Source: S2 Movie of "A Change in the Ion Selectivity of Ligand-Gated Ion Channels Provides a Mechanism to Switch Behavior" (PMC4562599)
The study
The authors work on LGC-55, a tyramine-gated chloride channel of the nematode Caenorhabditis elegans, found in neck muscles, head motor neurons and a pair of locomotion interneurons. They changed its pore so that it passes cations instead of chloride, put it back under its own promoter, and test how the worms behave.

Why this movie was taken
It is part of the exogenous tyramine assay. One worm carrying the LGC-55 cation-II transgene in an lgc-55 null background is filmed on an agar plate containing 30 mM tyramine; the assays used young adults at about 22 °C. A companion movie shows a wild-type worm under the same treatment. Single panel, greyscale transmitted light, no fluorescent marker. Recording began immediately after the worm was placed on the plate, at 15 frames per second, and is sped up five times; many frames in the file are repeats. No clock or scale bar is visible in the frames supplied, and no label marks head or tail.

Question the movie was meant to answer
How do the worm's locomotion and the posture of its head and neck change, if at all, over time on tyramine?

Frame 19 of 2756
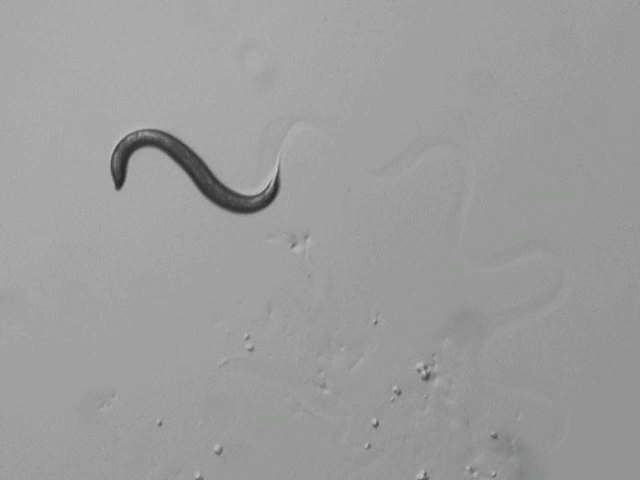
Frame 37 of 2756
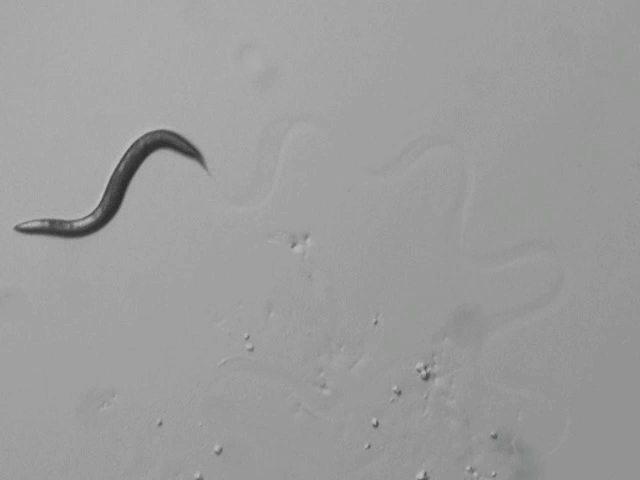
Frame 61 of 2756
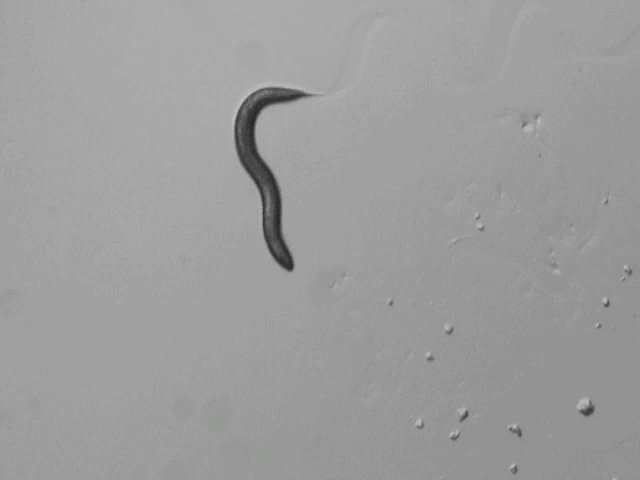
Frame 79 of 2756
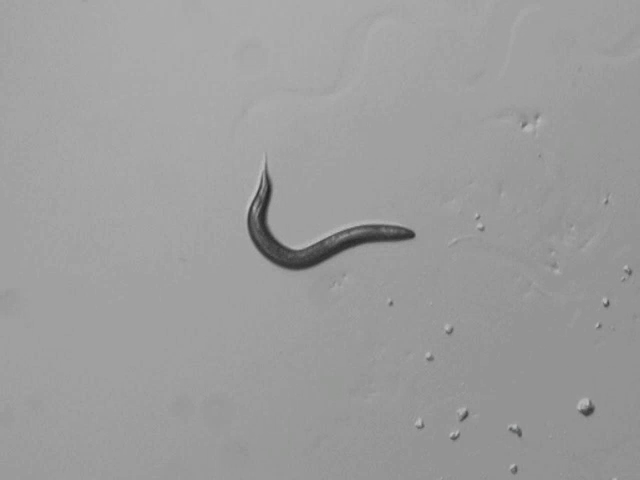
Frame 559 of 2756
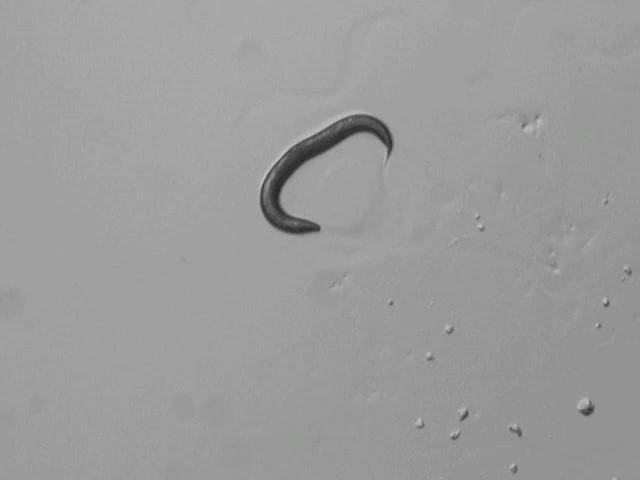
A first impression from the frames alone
Forward crawling never reverses and is not paralysed, through dozens of tight laps on tyramine. Seen: no reversal is visible at any point and propulsion continues to the last frame. Established: wild-type worms on this dose become immobile, and lgc-55 nulls keep head movement but still lose body movement (PMC3614513). Untreated worms off food also reverse spontaneously. Inference: the result exceeds loss of chloride inhibition and suggests that AVB is actively excited, overriding the SER-2 brake and suppressing spontaneous reversals. Low tyramine uptake could explain the lack of paralysis but not easily the lack of reversals.

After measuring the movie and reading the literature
Altered worm crawls forward only, despite paralysing tyramine
One worm whose tyramine receptor was changed from a brake into an accelerator crawled forward without a detectable reversal for about 35 tight turns on a tyramine plate that paralyses normal worms, as the paper itself draws and counts.

The worm carries a tyramine receptor whose pore was changed from chloride to cations, so a signal that normally quiets the forward-driving AVB neurons should excite them. The first reader noticed that it never backs up and never stops. What cannot be tested here comes first: neither AVB activity, nor an AVB-only channel, nor a ser-2 combination is available in these movies.

What is seen: in this one animal, 0 of 550 usable intervals are backward. One further interval is a camera jump. The worm makes about 100 undulations and 35 turns in one sense, and is still lapping in the final frames. The same measurement detected 80 of 80 artificial reversals, and in the wild-type companion it found backing in 156 of 156 intervals followed by stillness. Reversals shorter than the sampling gap cannot be excluded.

The observation is right, but it is the paper's own result. Figure 5A draws what appears to be this track wholly in the forward colour, loops included. Figure 5D gives about 81 forward and about one backward bend for this strain, and Figure 5C its delayed immobilisation beside the null mutant. The behavioural controls the reader asked for are largely there. The authors propose AVB depolarisation.

The reader's interpretation needs narrowing. The strain is slowed to paralysis rather than immune: about 95% are immobile by 20 minutes and roughly 60% still move at 7 minutes, close to this clip's estimated length. Suppressed reversals apply only on tyramine, since off it the strain reverses more than wild type, 13.3 against 5.2 per 3 minutes. That also makes low uptake a poor rival. Loss of inhibition alone fails because nulls stop early. Head neurons under the same promoter remain a live rival to AVB.

Whether SER-2 is overridden is open. Three of three eggs, in two events, first appear on the inside of the loop, so the laps look ventral, the direction SER-2 action favours. Against this, the loop is far tighter than published ventral circling after VD ablation, my automated side test failed, and head or neck bending could explain it.

One discrepancy: the legend says recording ended shortly after paralysis, yet the supplied file ends with the animal crawling. Late slowing is too small to count as approaching paralysis. The finding is real, but already reported and explained by its source.

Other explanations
1. Head and neck neurons or muscle (RMD/SMD, same promoter) hold the forward state instead of AVB: about 12%; not separable here. 2. Trapped mechanically in its own groove: about 4% as sole cause; head-first movement precedes the groove, but the groove could reinforce it. 3. Loss of chloride inhibition alone: about 2%; nulls make about 9 forward and 6-7 backward bends and nearly all stop by 6-8 min (Fig 5C, D). 4. Low tyramine uptake: about 2%; the off-tyramine rate would predict roughly 34 reversals in 7.7 min against 0 found (playback rate and matching plates assumed). 5. Sampling, camera or splice artefact: under 1%; 80 of 80 inserted reversals were detected.

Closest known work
Nearest: PMC4562599 (source, opened): same result, apparently the same worm, same explanation; the only difference is that the supplied file does not reach paralysis. Nothing in the handed-in finding is left as new. PMC3614513 (opened): 30 mM tyramine immobilises wild type within 5 min; ser-2 mutants first back up and then resume forward movement; lgc-55 nulls lose body but keep head movement; VD-ablated worms circle ventrally, radius 2.2 body lengths. Differs: no cation channel, no forward-only run from the start. PMC8570696 (opened): natural LGC-55 inhibits AVB and lengthens reversals; opposite sign. PMC8932558 (opened, keyword passages): RIM peptides in the escape response; different assay. The original 2009 LGC-55 paper (ref 19) was not found and not opened.

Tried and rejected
Slowest intervals (frames 401-436, 701-736) checked by eye: forward only. Frame 51-56 negative step is a camera jump. End-width and tip-darkness tests of head identity were uninformative; the visible whip tail was used. First S4 tracking failed on repeated frames; redone on 98 distinct frames it gives about -126 px around touch, with poor segmentation, so qualitative only. Automated egg-side test gave mostly 'outside'; the overlay shows why: the traced line hugs the inner edge and the eggs shift after laying. The side is therefore judged by eye.

